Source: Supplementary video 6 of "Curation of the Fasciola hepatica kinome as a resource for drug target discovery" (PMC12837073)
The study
The authors catalogue the protein kinases of the parasitic liver fluke Fasciola hepatica, then test small-molecule kinase inhibitors on living immature and adult worms in culture, using worm motility as the readout.

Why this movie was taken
It is one of a set of example clips illustrating the motility scale, scored by eye from 0 (no movement, even after being touched with forceps) through 1 (minimal) and 2 (reduced) to 3 (normal). It shows two immature flukes, one in the upper and one in the lower part of a single field. In the study, immature flukes were collected from rat livers four weeks after infection and kept in RPMI-1640 medium with 5% chicken serum at 37 °C; worms were viewed with a stereo microscope at 10× magnification. The images appear to be plain transmitted light, with no fluorescent marker. The treatment, if any, of these two worms, the frame interval and the scale are not stated.

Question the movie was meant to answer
How, and how much, does each of the two flukes move during the clip?

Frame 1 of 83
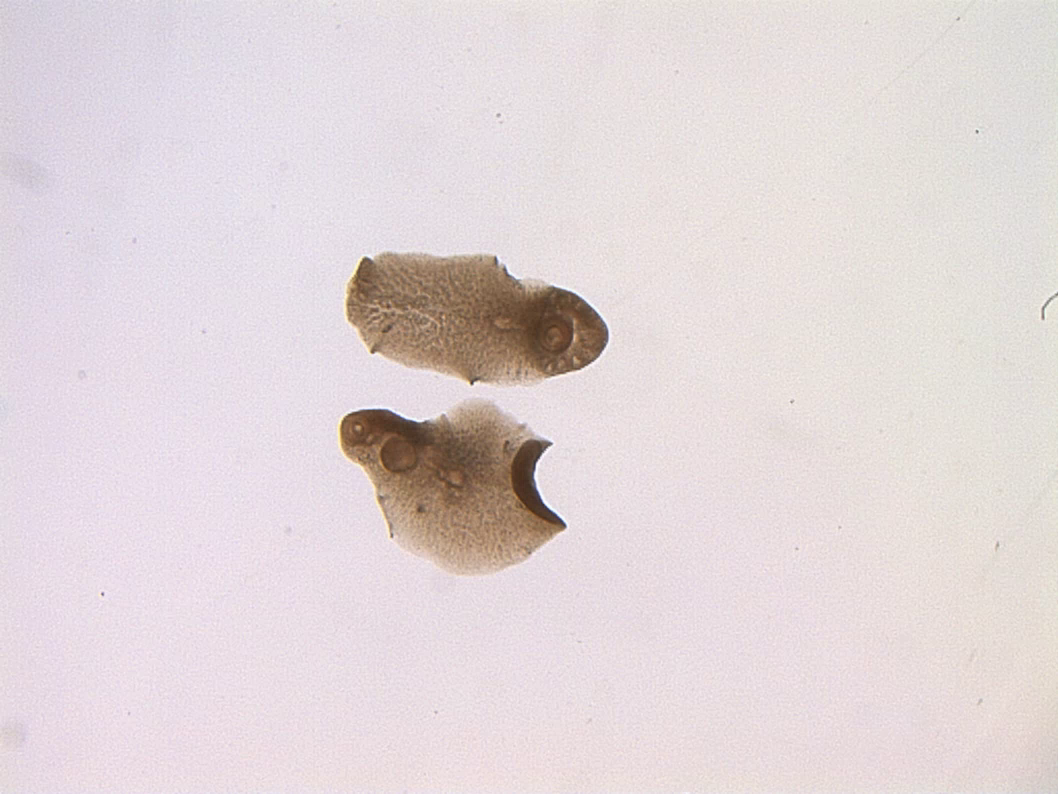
Two immature liver flukes lie side by side, each a flat, leaf-shaped worm without skeleton or body cavity. Movement comes from circular, longitudinal and diagonal muscle beneath a syncytial tegument, working against the parenchyma and coordinated by paired cerebral ganglia and nerve cords. Circular muscle lengthens and narrows the body, longitudinal muscle shortens it, and the suckers give grip. In the host, this drives migration through the liver. Kinases act in muscle, nerve and tegument signalling, so failing motility is a broad readout of inhibitor damage, though these worms' treatment is not stated.

The upper fluke is fairly extended, with its blunt anterior cone pointing away from its broad hind body and the ringed ventral sucker just behind it. The lower fluke faces the opposite way, its narrow cone bearing the small oral sucker ahead of the larger ventral one. Its hind body is broad and short, and the rear margin is drawn into a dark crescent, probably tissue folded or curled over, since thicker tissue passes less light. The dense cones may likewise reflect local contraction. Fine pale branches in the upper worm's hind body are probably excretory canals or gut branches.

Both bodies look largely intact, but posture alone cannot reveal whether either worm is moving, so neither can be scored yet.

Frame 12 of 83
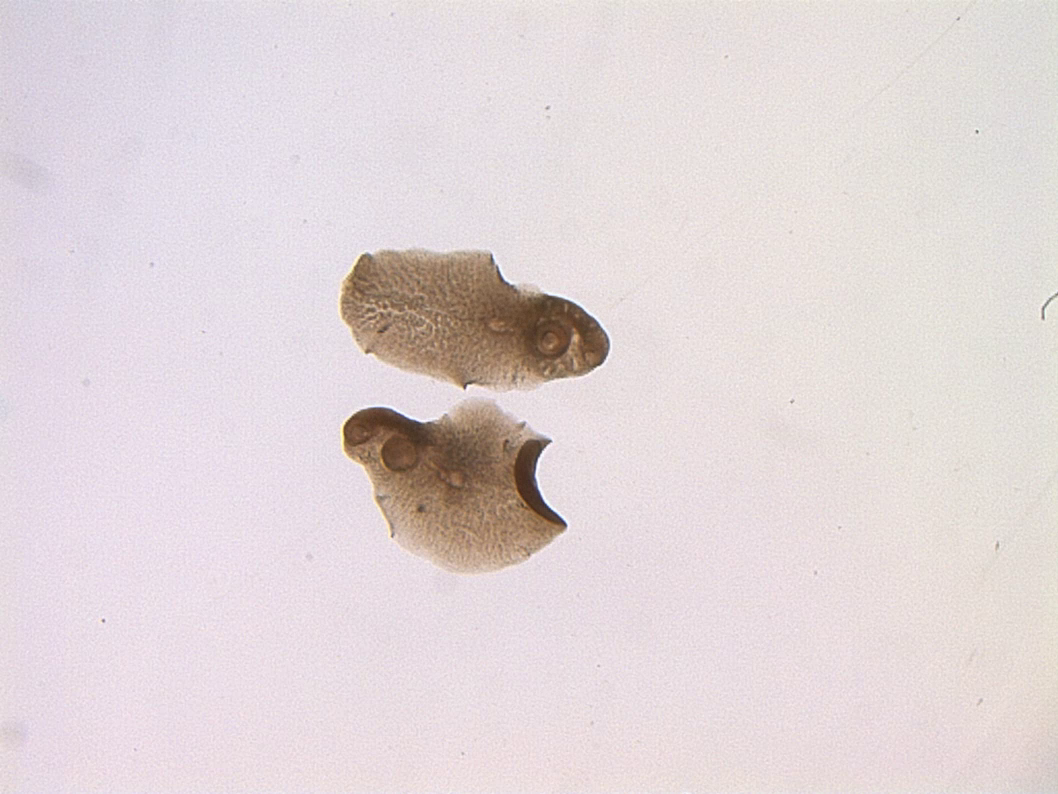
Both flukes are alive and moving their front ends, while their hind bodies stay almost still. The upper fluke swings its cone toward its neighbour and lengthens slightly. Its shoulder notch on the far side opens, as expected if longitudinal muscle shortens on the near side while the opposite side relaxes. The cone also becomes paler, with bright branches, probably of the gut, showing more clearly between the suckers. Local relaxation that flattens and thins the tissue would explain this, though a slight tilt could contribute.

The lower fluke curls its cone tip in toward its ventral sucker, so the oral sucker turns partly out of view and the cone becomes rounder and darker, probably by local longitudinal contraction. Its dark rear crescent barely changes, which favours a stable fold over an active contraction.

These gradual shape changes cannot be passive drift, so neuromuscular control works in both worms. Neither scores 0, but one slow bend each cannot separate minimal from reduced motility.

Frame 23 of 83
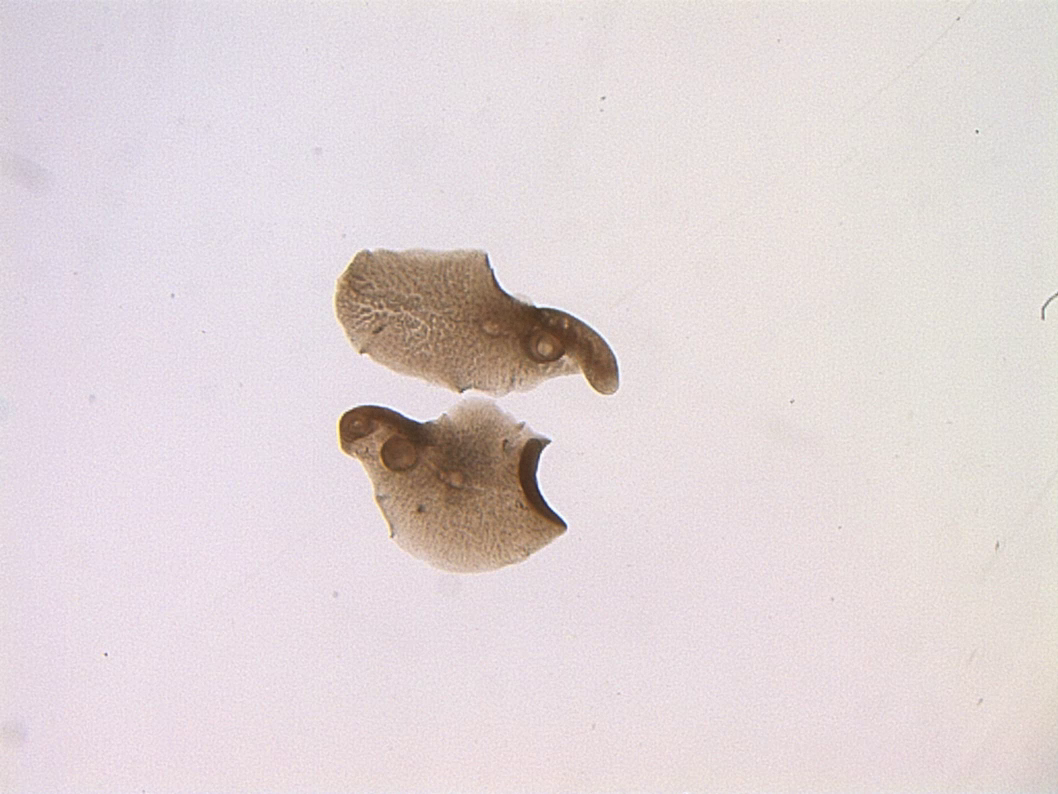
The upper fluke now turns its broad cone into a narrow, hooked probe that reaches past its ventral sucker toward its neighbour's side. Circular muscle probably squeezes the cone thinner and longer, while longitudinal muscle on the concave side bends it. The pale branches between the suckers disappear as the cone narrows and darkens, consistent with thickened tissue, although the cone may also be rolling partly edge-on. The reshaping is slow at first, then quickens. The ventral sucker's centre becomes paler, perhaps because its cavity opens or faces the light more directly. The sucker and hind body slip back slightly together, so the sucker is probably not gripping firmly.

The lower fluke makes only a small movement: its cone tip turns and the oral sucker shows more clearly, partly reversing the earlier curl. Its rear crescent thins very slightly, still consistent with a fold.

Both worms keep moving, the upper one more strongly, but neither shows a coordinated whole-body wave. The upper fluke now looks more than minimally motile; the lower remains nearer minimal.

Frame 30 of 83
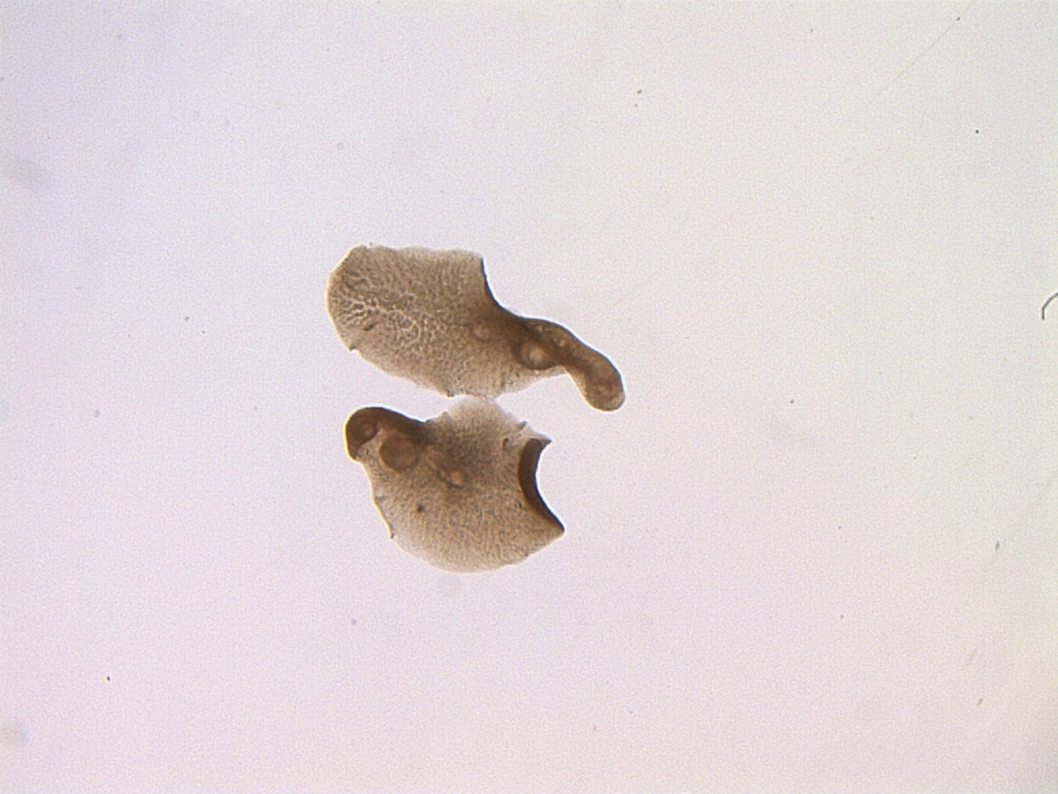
The upper fluke now drives its cone further forward, opening the hook into a longer, gently bent probe. The distance from ventral sucker to tip grows by roughly a quarter, and a waist forms behind a rounded tip. A local band of circular muscle contraction would do this, squeezing the soft parenchyma forward, while the longitudinal muscle that held the hook relaxes. As the tip advances, the ventral sucker and hind body slide backward together with little change in length. The cone's extension is probably pushing against an unanchored body, which strengthens the idea that the sucker is not gripping: the worm reaches but does not pull itself along. The sucker's ring turns paler and oval, most likely because it tilts or its rim relaxes.

The lower fluke draws its oral sucker slightly back toward its ventral sucker, renewing the earlier curl. Its cone can therefore reverse direction repeatedly, but over a small range; its hind body and rear crescent hardly change. The upper worm remains clearly the more active.

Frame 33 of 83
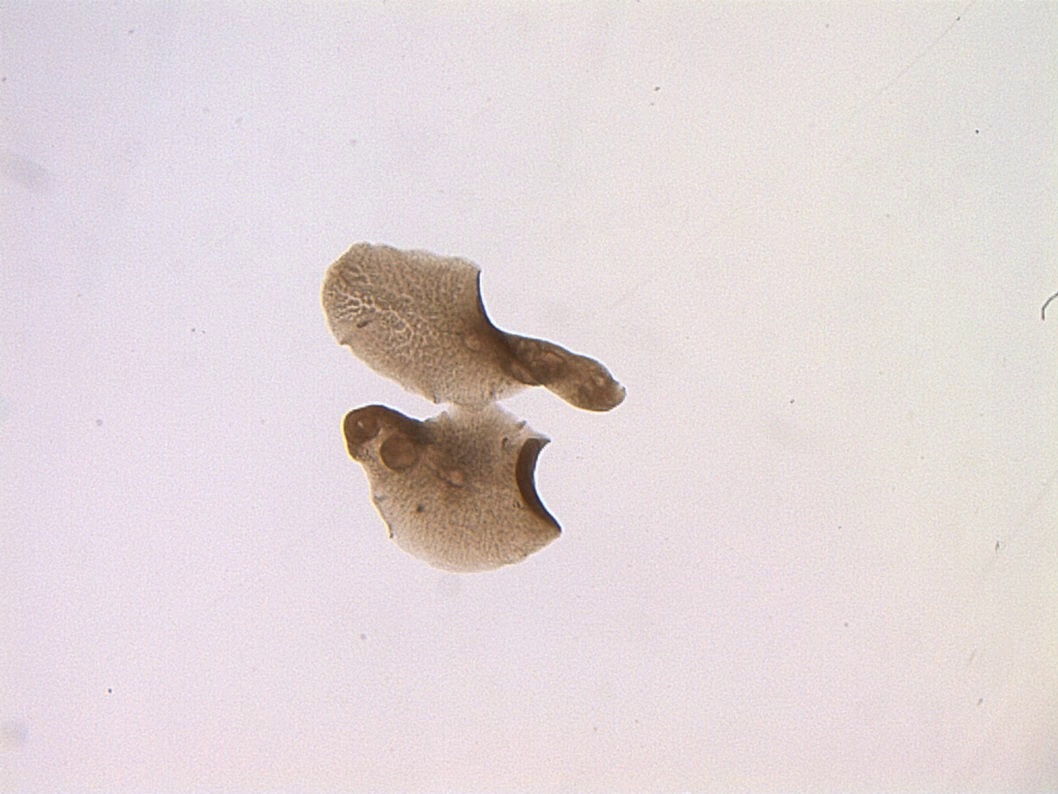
The upper fluke stops lengthening its cone and appears to twist and straighten it. The waist fills out, the base of the cone swings toward the neighbour, and the tip hardly advances but turns back to point along the cone. Circular muscle is probably relaxing at the waist, while unequal longitudinal contraction straightens the probe and diagonal muscle adds the twist. The ventral sucker narrows and darkens beneath the cone's edge, suggesting that it is rolling edge-on or being overlapped; this favours tilt over rim relaxation for its earlier oval shape. Pale internal structures, probably gut branches, reappear as the cone broadens. The hind body slides back slightly, and its shoulder margin curves more steeply, so the cone's movement still pulls on a poorly anchored body.

The lower fluke barely changes. A pale spot appears in its oral sucker, perhaps as the opening turns into view. The upper fluke has now extended, bent and probably twisted its front end, strengthening the contrast in motility between the worms.

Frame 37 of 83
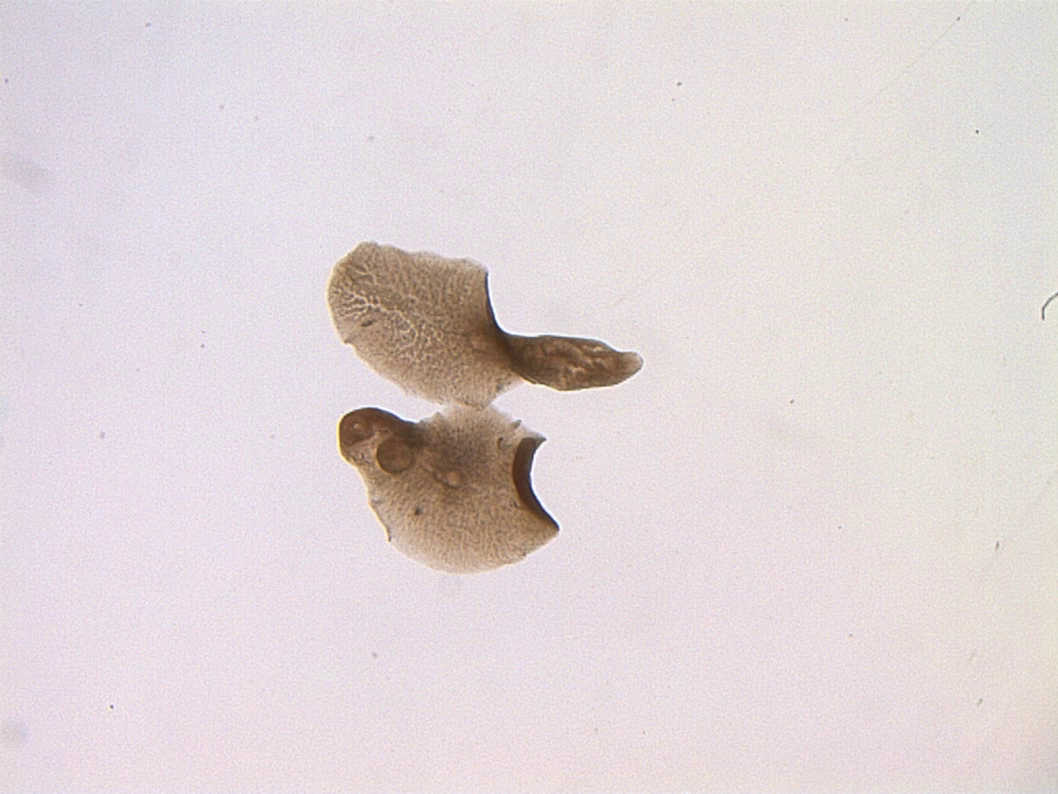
The upper fluke swings its extended cone away from its neighbour, reversing the earlier reach. The swing is smooth and fairly steady, and the cone gains little length, so this is mainly bending: longitudinal muscle on the far side probably shortens while the neighbour-facing side relaxes. The tip tapers to a narrow, paler point, probably as circular muscle squeezes it locally. The ventral sucker's dark outline disappears from the cone's base while pale, probably gut, branches become clear along the cone. This fits continued twisting that brings another face into view, probably helped by diagonal muscle, although the cone may simply be overlapping the sucker.

The upper hind body now shifts slightly forward, the way free particles drift, so flow could help carry it. The lower fluke slides a little the opposite way, against that drift, with almost no change in shape. The two margins now touch, so the lower worm is probably being pushed by its neighbour rather than moving itself; neither shows crawling. The upper fluke can thus probe in both directions, while the lower shows no clear new muscular movement.

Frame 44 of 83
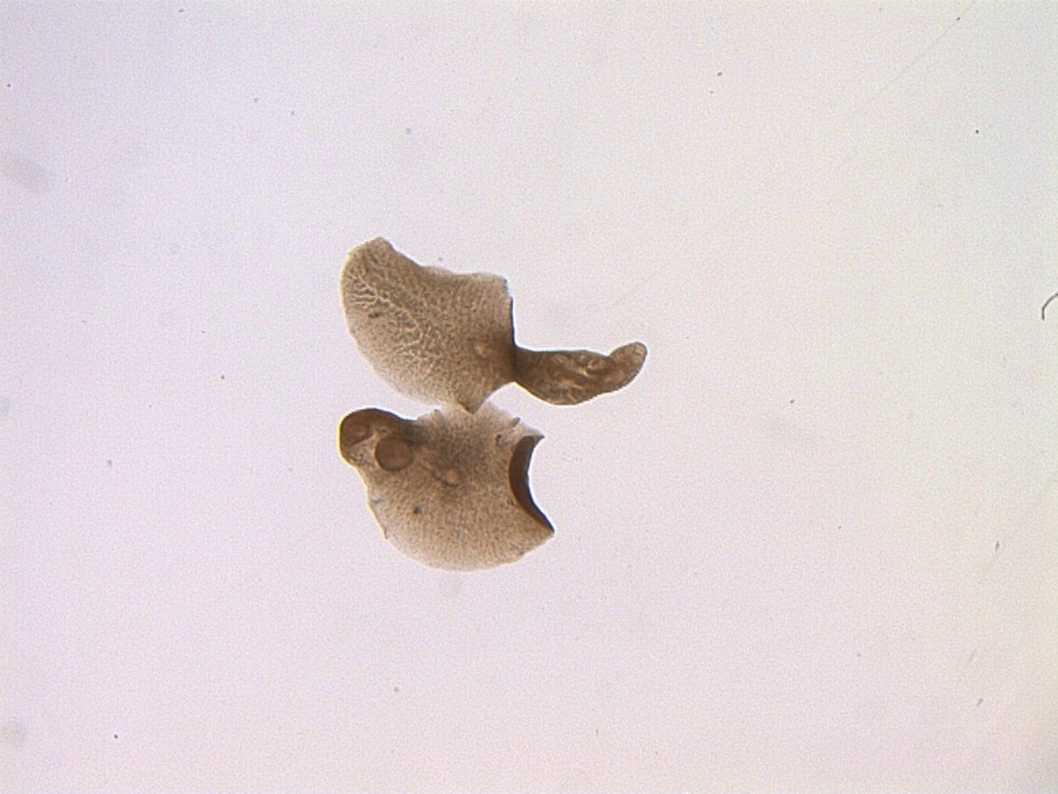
The upper fluke now bends its front end in two opposite directions at once. The tip curls away from its neighbour while the mid-cone bows toward it, and a narrow neck forms at the cone's base. Longitudinal muscle is probably shortening on opposite sides at different levels, with circular muscle tightening the neck, so control is regional within the cone. The tip curls early, then the neck and bow gradually sharpen.

The hind body also reshapes more clearly than before: its shoulder advances more than its rear, its outer margin becomes concave, and a point forms beside the lower worm. This suggests muscular lengthening and narrowing, perhaps with some tilting. The tip gains little ground as the body catches up, but it swings freely and particles drift the same way, so this is not evidence of crawling.

The lower fluke shows only a slight shift at its rear margin and a fading pale spot in its oral sucker, too little to establish a new contraction.

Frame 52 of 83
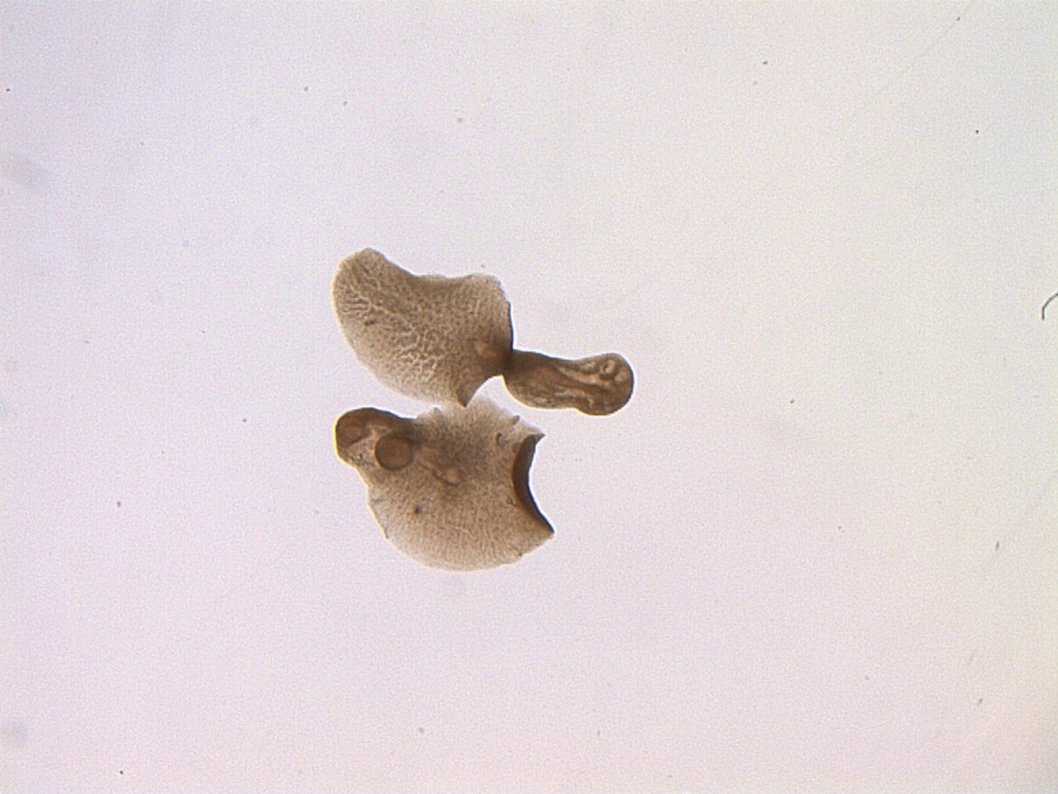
The upper fluke tightens its tip curl into a small hook pointing away from its neighbour, then draws the hook in, leaving a blunt, rounded end. Longitudinal muscle on the concave side probably shortens first. The hook then either folds over the cone's face or retracts as longitudinal muscle shortens all around the tip. The pale branches, probably gut, now loop round inside the end, which favours folding, though retraction would also buckle them. The hook builds gradually and vanishes faster, while the neck stays narrow, so circular muscle there probably holds its tone as the tip reshapes.

The hind body joins in modestly: its outer margin hollows further, its rear tilts toward the neighbour, and the point beside the lower worm sharpens. Muscular bending or edge-curling is likely, without forward progress.

The lower fluke's cone edge creeps slightly outward while its ventral sucker stays put, suggesting a weak, slow extension. Its activity still looks minimal beside the upper worm's continuous, regionally controlled probing.

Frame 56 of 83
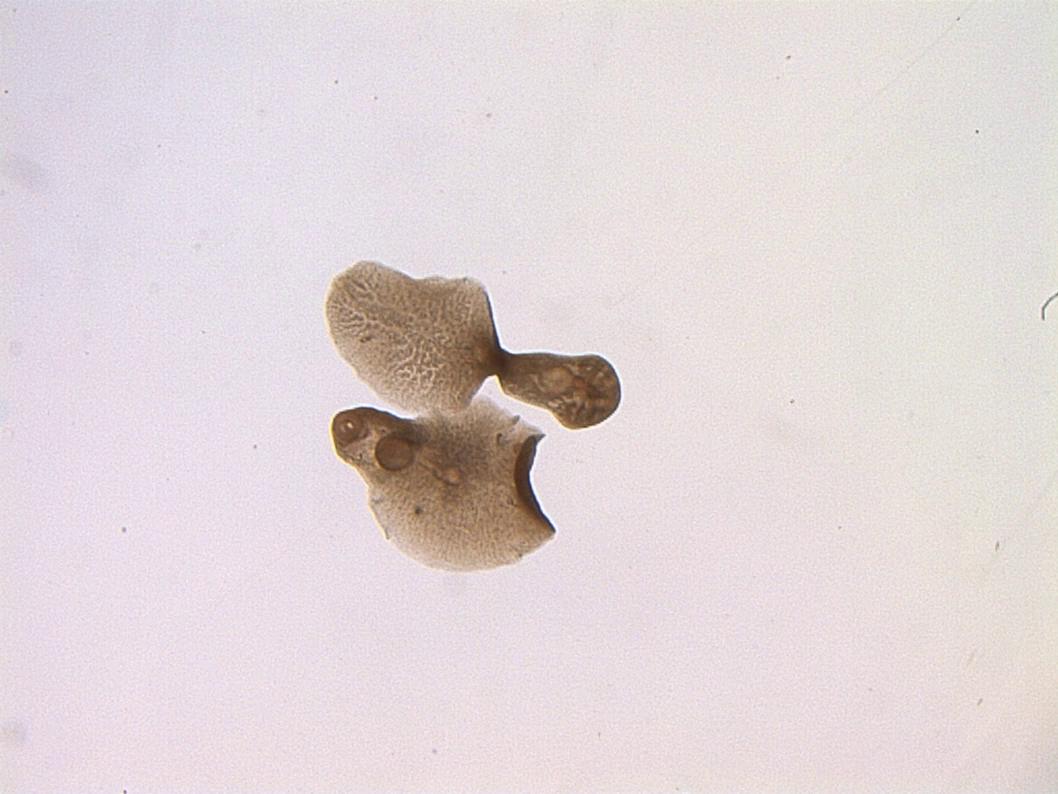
The upper fluke now gathers tissue into the end of its cone, which swells into a broad bulb bulging toward its neighbour. The distance from neck to tip hardly changes, so the cone is not simply retracting: its inner branches, probably gut, crumple from long loops into short, crosswise bends. Longitudinal shortening or folding of the tip probably packs tissue there, while circular muscle relaxes around the bulb and stays contracted at the neck. A pale disc emerges mid-cone; it could be the ventral sucker showing through, or the folded-in oral sucker.

The hind body draws back and shortens slightly, its shoulder retreating while its rear tilts further toward the neighbour. The point beside the lower worm blunts, reversing the earlier lengthening, although overlap may hide its tip.

The lower fluke gradually turns its oral sucker into view, exposing a pale spot, probably the mouth, as its cone reaches out very slightly. With its ventral sucker still, this is weak muscular uncurling rather than drift.

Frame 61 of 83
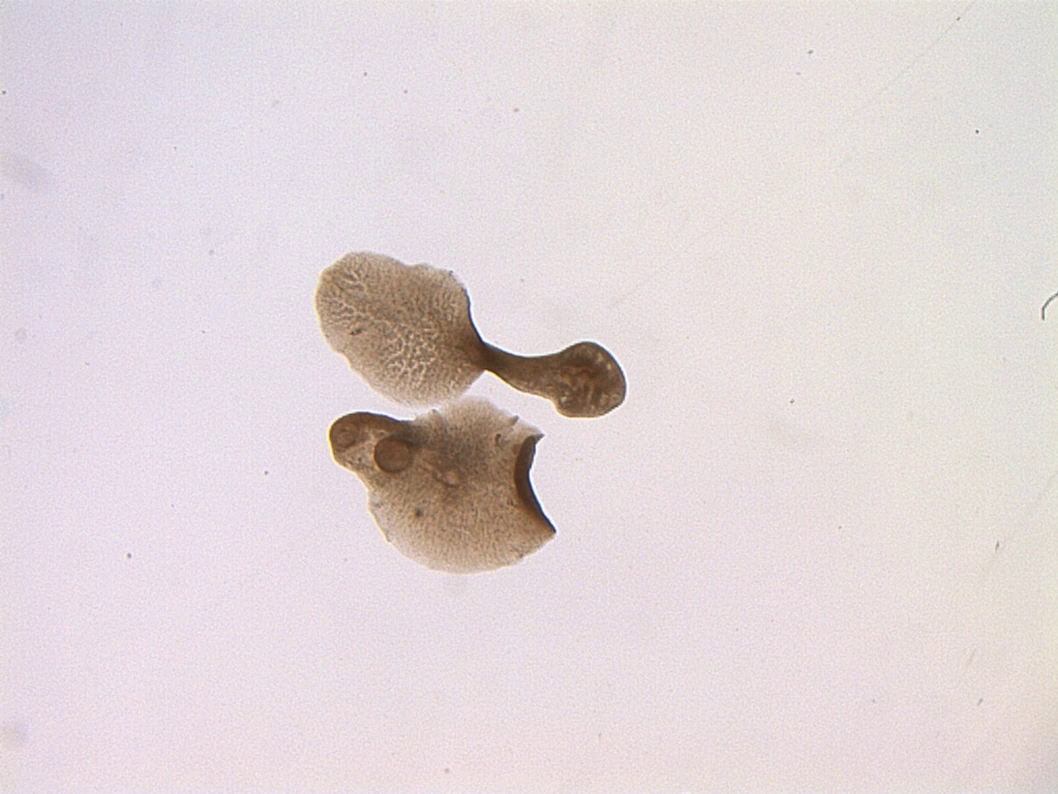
The upper fluke spreads the constriction at its neck forward into the middle of its cone, making a slender stalk behind a compact bulb. Circular muscle is probably contracting in a band that advances toward the tip, squeezing parenchyma ahead of it, much like a local peristaltic wave. The distance from neck to tip grows by about 15%, and the far side of the cone hollows gradually as the bulb comes to bulge on both sides. The pale disc mid-cone fades as the tissue there darkens, so it remains unidentified. The bulb's inner branches stay crumpled, suggesting that its tip is still contracted or folded.

The tip gains little ground while the hind body slides back and away from its neighbour, mostly late on, again consistent with pushing without grip. The point beside the lower worm withdraws, the margin rounds off and the two worms part, so the earlier blunting was a real change of shape rather than only overlap.

The lower fluke's oral sucker loses its pale spot early and its cone tip darkens slightly, probably a weak turn or re-curling. Its rear crescent becomes slightly shallower, so the fold may be starting to relax, although release of the neighbour's contact could contribute.

